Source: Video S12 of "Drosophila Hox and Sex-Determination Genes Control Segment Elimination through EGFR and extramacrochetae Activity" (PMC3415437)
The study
The authors film the abdomen of living Drosophila pupae to study how the posterior abdominal segments (A6, A7, A8) develop in males and females, and which genes are involved. The abdominal surface at this age contains large larval epidermal cells and small histoblasts, the precursors of the adult epidermis.

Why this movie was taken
It is the wild-type reference for a movie of a mutant with the same markers. A male en-Gal4 UAS-GFP/His2A-RFP pupa is filmed. Green (GFP) marks engrailed-expressing posterior compartments of the segments; red (His2A-RFP) marks nuclei. Moving macrophages or hemocytes have a strong red signal and make histoblasts hard to see. Single panel, confocal maximum projection; posterior is at the top, where the genitalia lie. The frames carry no labels saying which green band belongs to which segment. About 36 to 48 h after puparium formation, one frame every 10 min, 71 frames. No scale bar or printed clock.

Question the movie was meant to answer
How do the green posterior-compartment bands and the cells between them change in position and extent, relative to the genitalia, over this period?

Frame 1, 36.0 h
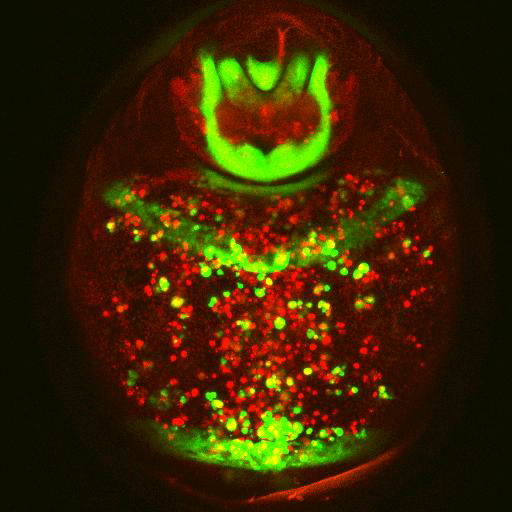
The abdominal epidermis of this male pupa is being rebuilt. Known from other work: small histoblasts proliferate and spread as large larval cells are extruded and engulfed by hemocytes, with the dorsal midline usually cleared last. Each segment keeps an anterior compartment and an engrailed-expressing posterior one, so the GFP bands serve as segmental landmarks. Adult males lack a visible A7 segment, and the movie can test how that territory is lost or rearranged by following band spacing relative to the genitalia.

At 36 h, engrailed cells form a strong, nearly bilaterally symmetric cup around the developing genitalia. Just anterior lies a thin, short, weak arc, then a broad V-shaped band, and further anterior another broad band. The V is probably posterior A6 and the next band posterior A5. The arc more likely belongs to the genital rim, perhaps A8, than to posterior A7: in a younger male with the same markers, a similar arc hugs the genitalia while a separate larval band, probably posterior A7, is cleared in front of it. The epidermis between arc and V would then be what remains of A7, widest at the flanks.

Replacement appears to be in its late stages: rounded GFP-positive bodies cluster near the midline of both broad bands and scatter between them, probably dying larval cells or hemocytes carrying their GFP-laden debris. Abundant bright His2A-RFP bodies, probably mostly hemocytes, hide the histoblast nuclei, so the bands are the more reliable guide here.

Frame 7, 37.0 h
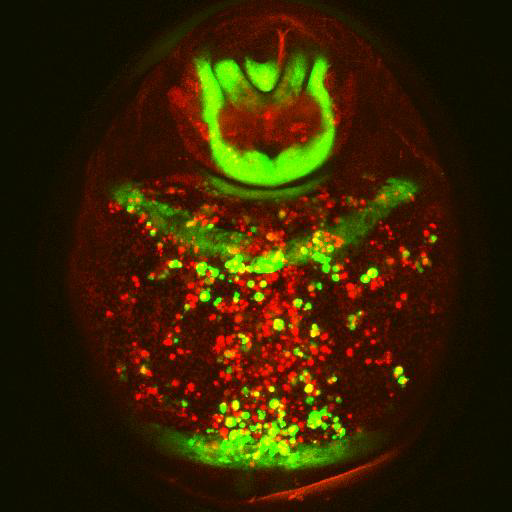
The epithelium is still exchanging larval cells for histoblasts, with little net change yet in segment layout. At the midline of the V, the bright GFP-positive patch contracts to a compact plate flanked by rounded bodies, while weaker, smoother GFP now looks more continuous beside it, especially in one arm. This fits the last large larval posterior cells leaving as histoblasts close in. In the more anterior band, the tight midline cluster breaks into separate bodies spread sideways and posteriorly, probably cell fragments carried by hemocytes.

The tips of the V shift slightly toward the midline, and the genital cup with its thin arc moves slightly anteriorly. The strip between arc and V persists, with fewer bright His2A-RFP bodies at its flanks; that probably reflects hemocyte movement and does not show epidermal loss.

The cup also tilts a few degrees. Male genitalia are known to rotate at about this stage, so this may be the end of that rotation, though slight whole-body movement could contribute.

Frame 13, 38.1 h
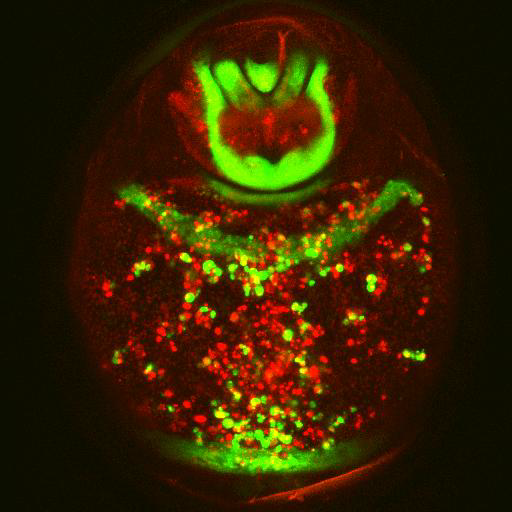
The last large engrailed-expressing larval cells at the midline now appear to be cleared, leaving the posterior compartments more fully histoblast-derived. The compact GFP-positive plate at the point of the V persists until about 37.2 h, then breaks into rounded bodies within roughly 20 to 30 minutes. These lie mostly just anterior to the V, while weak, even GFP now nearly joins its two arms across the midline, posterior to where the plate lay. That sequence fits larval cell death and engulfment by hemocytes as the histoblast sheets meet, although extrusion itself is not resolved.

The more anterior band follows the same course: a lateral GFP-positive cluster fragments after 37.4 h, and the midline bodies thin out over a smoother band.

The presumptive A7 strip between arc and V loses about a third of its length at the midline. Most of that comes from the V, whose point flattens posteriorly as histoblast territory replaces the larval plate; the genital cup and thin arc add a smaller anterior advance. The cup shows no further tilt, so its rotation is probably complete, in line with the 36 to 38 h end of male genital rotation reported elsewhere [PMC4682055].

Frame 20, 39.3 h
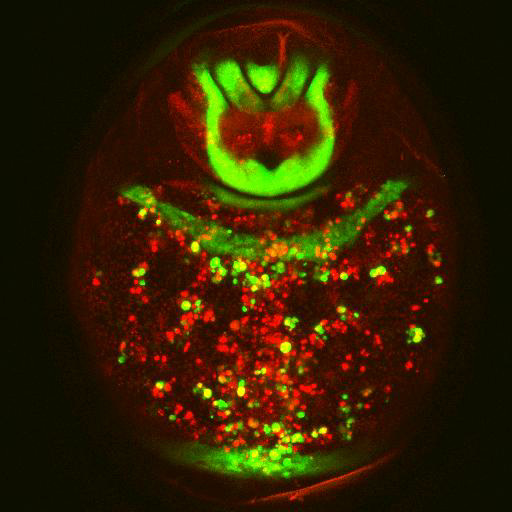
The presumptive A7 strip is shortening at the midline, mainly from its posterior side. The base of the genital cup and the thin arc advance gradually toward the V while the V's midline stays nearly in place, so the gap narrows by roughly a fifth. The cuticle behind the genitalia drifts in the same direction by less than half as far, and the cup's posterior tips may shift slightly too, so some body movement contributes; the narrowing of the gap itself cannot come from drift. The strip could be losing cells, contracting or folding beneath the genital rim; these markers do not separate those possibilities.

The V now forms a smoother, continuous arc across the midline, supporting fusion of the left and right posterior histoblast territories. One arm also slims as signal along its anterior border is lost. At the opposite lateral tip, a GFP-positive hook disappears by about 38.7 h, leaving scattered bodies nearby, probably from late larval-cell removal.

Between the broad bands, the blurred core of a midline His2A-RFP patch fades by 38.7 h, but the total signal there hardly falls, so hemocyte reshuffling explains it better than wholesale clearance. Many GFP-positive bodies just anterior to the V linger, suggesting slow debris processing.

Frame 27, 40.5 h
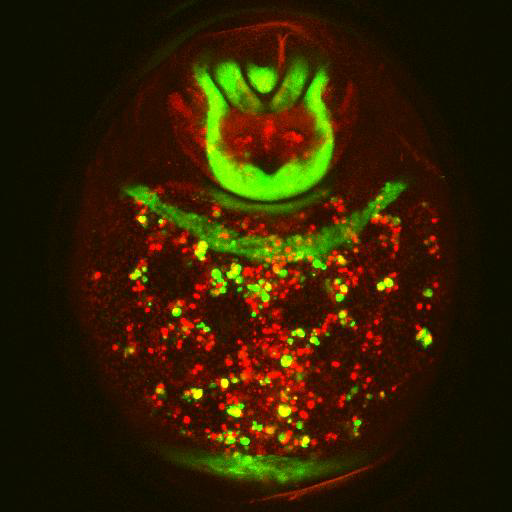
The genital cup and its thin arc keep advancing toward the V while the V's midline barely moves, so the presumptive A7 strip continues to shorten slowly, and mainly from its posterior side. The cup's posterior tips stay in place, so this still looks like local reshaping at the anterior genital rim, not a shift of the whole pupa. The V's lateral tips also hold position, leaving a wider strip at the flanks than at the midline. There is still no sign that its A7 cells are being extruded, since their nuclei cannot be followed.

The clearest change is in the more anterior band. GFP-positive bodies crowding its midline thin out by about 40.1 h, exposing a smoother, continuous band, as the V showed earlier. Hemocytes probably carry this debris away, although bodies leaving the projected depth could contribute. This band also edges anteriorly, slightly lengthening the presumptive A6 territory as A7 shortens; tissue expansion or curvature could explain that. The GFP-positive bodies in front of the V still persist.

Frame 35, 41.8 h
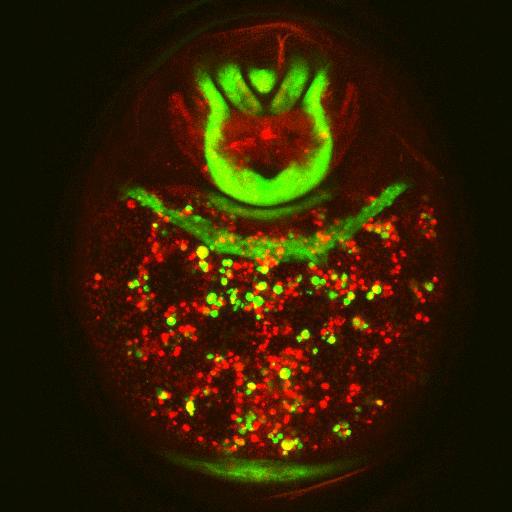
The presumptive A7 strip keeps shortening gradually from its posterior side. The base of the genital cup and the thin arc again advance anteriorly together, while the V's midline and lateral tips hold position and the cup's posterior ends shift less than its base. About a third of the original strip is left at the midline, still wider at the flanks. Because the arc keeps its spacing from the cup, the loss lies between arc and V, where remaining A7 would be; whether cells leave, contract or fold under is still unresolved.

The posterior compartments themselves look more settled: the V's arms become slimmer and more sharply edged, and the more anterior band is now smooth and nearly free of GFP-positive bodies. That band also starts to dim together with the cuticle beside it, so it is probably leaving the imaged depth. In front of the V, GFP-positive bodies remain numerous but spread from compact clusters into separate spheres, some drifting anteriorly while the V stays still. That independent movement fits debris carried by hemocytes beneath the epithelium better than cells fixed within it.

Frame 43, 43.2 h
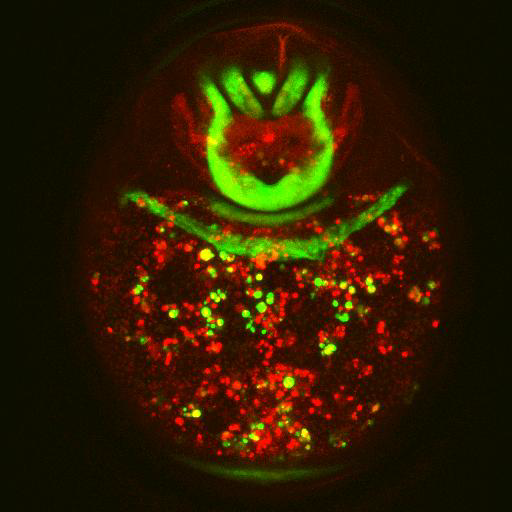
The presumptive A7 strip keeps shortening at the same slow pace, so this is sustained remodelling without an abrupt collapse. The base of the genital cup and the thin arc move a little further anteriorly together, while the V's midline barely shifts and only a slim strip with scattered His2A-RFP bodies remains between arc and V. The cup's posterior tips and one of the V's lateral tips also creep anteriorly, but by less than the cup base, so slight body drift may add to the local reshaping. How the strip's tissue is lost is still unresolved.

In front of the V, debris handling continues: the GFP-positive bodies, earlier a loose transverse row, shift anteriorly and gather into separate clumps, and two neighbouring groups merge by about 43.0 h. Hemocytes collecting and carrying engulfed larval remains would explain this.

The more anterior band dims and thins, but nearby cuticle fades too, so it is probably leaving the imaged depth and not losing engrailed expression.

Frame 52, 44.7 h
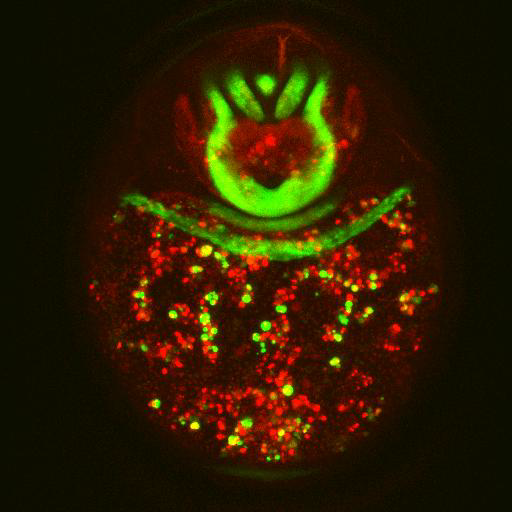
The presumptive A7 strip continues its slow loss, and at the midline the thin arc now nearly abuts the V. The cup base and arc advance anteriorly together, while the V's midline moves much less. The cup's posterior tips and the V's lateral tips also creep slightly anteriorly, so some drift contributes, but drift alone would not narrow the gap. The flanks remain wider. The arc persists, so what is disappearing is still mainly tissue between the two GFP bands, by an unresolved route.

The V's anterior border smooths: a small corner beside the midline, at the base of one arm, is seen at 43.2 h and gone by about 43.9 h, leaving an even, slimmer band. Straightening of the compartment boundary as the fused histoblast sheets settle is a plausible cause.

Hemocyte-like bodies regroup into chains and arcs around dark, cell-poor areas, possibly guided by underlying tissue. One GFP-positive cluster separates after about 44.2 h, leaving a body farther anteriorly, consistent with debris being carried. The more anterior band keeps fading, probably out of the imaged depth.

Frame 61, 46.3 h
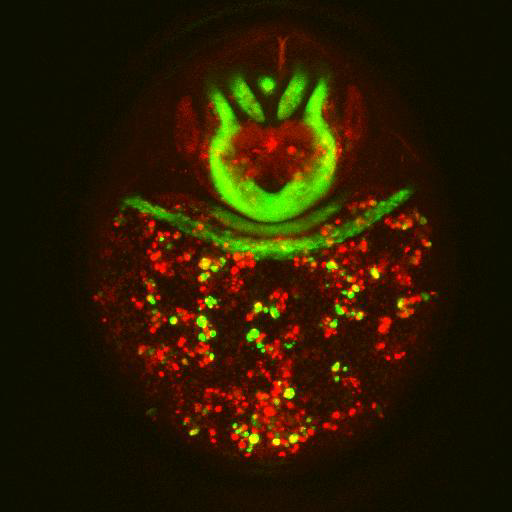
The presumptive A7 strip is now almost gone at the midline, where the thin arc nearly touches the V. The cup base and arc still advance anteriorly together, but by about a third less than over the previous hour and a half, so the approach is slowing as the gap closes. The V's posterior edge at the midline does not retreat ahead of them; its anterior edge recedes slightly at the base of one arm, slimming the band. The cup's posterior tips and one of the V's lateral tips creep anteriorly by less, so drift is again only part of it. The arc itself persists beside the cup. At the flanks, a file of His2A-RFP bodies still occupies the remaining gap. Cell loss and folding remain indistinguishable.

The hemocyte chains prove transient: the arch just anterior to the V breaks up by about 45.3 h, leaving a wider cell-poor area, which weakens my idea that fixed underlying tissue guides them. Two GFP-positive clusters converge near the midline, while another body separates into smaller pieces by 46.3 h, consistent with hemocytes redistributing engulfed debris. The more anterior band has almost left view.

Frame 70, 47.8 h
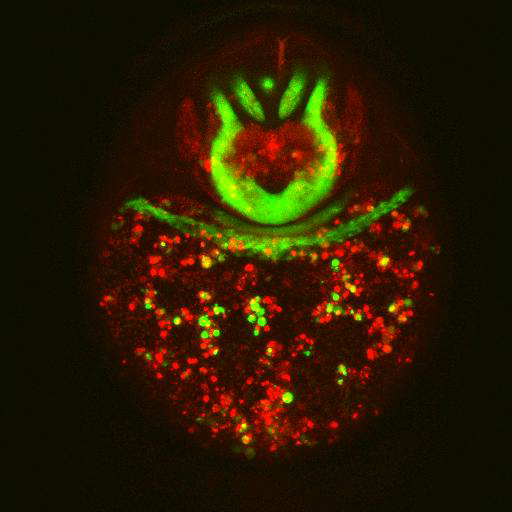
The presumptive A7 strip is almost closed at the midline: only a thin, weakly labelled seam separates the arc from the V. The genital cup has nearly stopped advancing, and this last narrowing comes at least as much from the V, which shifts slightly posteriorly at and beside the midline while its lateral tips hold. Posterior A6 is therefore probably flattening toward the genitalia as the final A7 tissue goes. The arc itself now looks dimmer at the midline while the V beside it keeps its brightness; the arc may be starting to contract or tuck under the genital rim, although a small focus change could also dim it. The flanks keep some tissue, marked by His2A-RFP bodies. Over the whole movie, A7 shortens gradually while the V, once joined, stays continuous; how its cells are lost remains unresolved.

The V's anterior edge gains a small point at the midline by about 47.3 h, so its border is still being reshaped. Ahead of it, two GFP-positive clusters join into one column, consistent with hemocytes still gathering debris.

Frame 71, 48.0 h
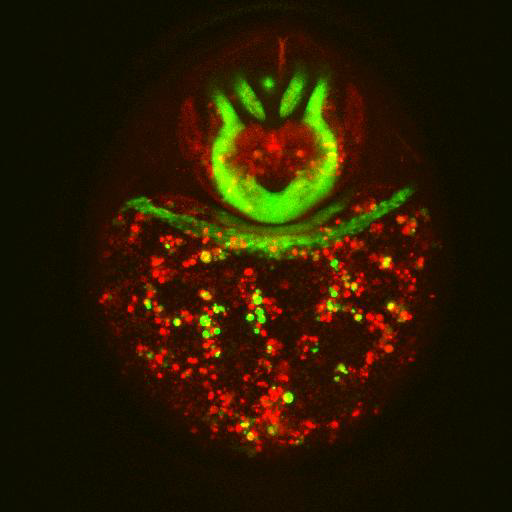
The posterior epidermis shows no resolvable change over these last ten minutes: the genital cup, thin arc and V keep their positions and spacing. That is expected if A7 shortens over hours and not in abrupt steps. A very thin, weakly labelled seam still seems to separate arc from V, and tissue remains at the flanks. By 48 h, presumptive A7 is therefore nearly lost at the midline, while the engrailed-expressing arc and V on either side both persist. Extrusion, contraction and folding under the genital rim remain possible.

The hemocyte-like bodies are the only part that visibly moves. The GFP-positive column ahead of the V loosens slightly, while neighbouring clusters shift by about a body width or less and the cell-poor areas persist. This is consistent with hemocytes still carrying larval debris, so cleanup probably outlasts the merging of the histoblast sheets.

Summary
Larval epidermis is replaced by spreading histoblasts while the male posterior abdomen is reshaped. From 36 to about 38 h, the last large engrailed-expressing patch at the midline of the V (presumptive posterior A6) breaks into rounded bodies. A continuous, smoother band spans the midline by 39.3 h, and the next anterior band clears similarly by 41.8 h. Mobile GFP-positive bodies, probably hemocytes carrying larval debris, remain at 48 h.

Meanwhile the genital cup and the thin arc beside it advance anteriorly together, nearly closing the presumptive A7 territory in front of the V by 46.3–48 h. The V meets them partway: its midline point flattens posteriorly, mostly by about 38 h as histoblast territory replaces the larval patch, with a smaller late shift after 46 h. Rotation of the cup by a few degrees ends by about 37 h. The cuticle behind the genitalia drifts anteriorly about a quarter as far as the cup base, so drift explains only part of its advance and none of the gap's closure. How A7 cells are lost is not resolved here.

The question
The movie answers this clearly for band positions, but only partly for the cells between them. The genital cup and arc keep close spacing as both approach the V. At the midline, the arc-to-V gap is wide at 36.0 h, about half as long by 39.3 h, about a third at 41.8 h and nearly closed at 46.3–48.0 h. Up to 39.3 h, V flattening and arc advance contribute about equally; later the arc's advance dominates until it slows after about 45 h, and the V supplies much of the last narrowing. The flanks retain a wider gap. The V becomes slimmer and continuous; the arc persists. The more anterior band leaves view by about 46.3 h. Segment identities are inferred, and hemocytes hide histoblast nuclei, so extrusion, contraction and folding remain indistinguishable. In the matched emc-mutant movie, the cup and arc also advance, yet roughly half of the gap remains, so genital advance alone does not close it. The study's captions for other males describe A7 histoblasts being extruded, which makes extrusion the likeliest cause.

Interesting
1. The arc outlasts the tissue in front of it. In a younger male of the study, a similar arc persists beside the genitalia while a separate larval band, probably posterior A7, is cleared. The arc may therefore be an A8 or genital-rim structure that A6 finally meets. I am confident that it persists, less so of its identity. A lineage label for A7 and A8 compartments, with membranes imaged in optical sections, would settle it.

2. The V's arms shrink to about half their width between 36.0 and 48.0 h. Posterior A6 cells might rearrange or contract along the body axis, perhaps under tension from the advancing genitalia. The slimming is clear, though larval-cell loss, tissue curvature and focus could contribute; the mechanism is a guess. Cell tracking and laser cuts between arc and V would test it.

3. GFP-positive bodies persist for about ten hours after the midline patch breaks up, while the hemocyte-like bodies leave changing cell-poor areas. Slow digestion or repeated uptake could explain the persistence. I am moderately sure they are engulfed debris. A separate hemocyte marker with an acid-sensitive reporter of engulfed material would test this.

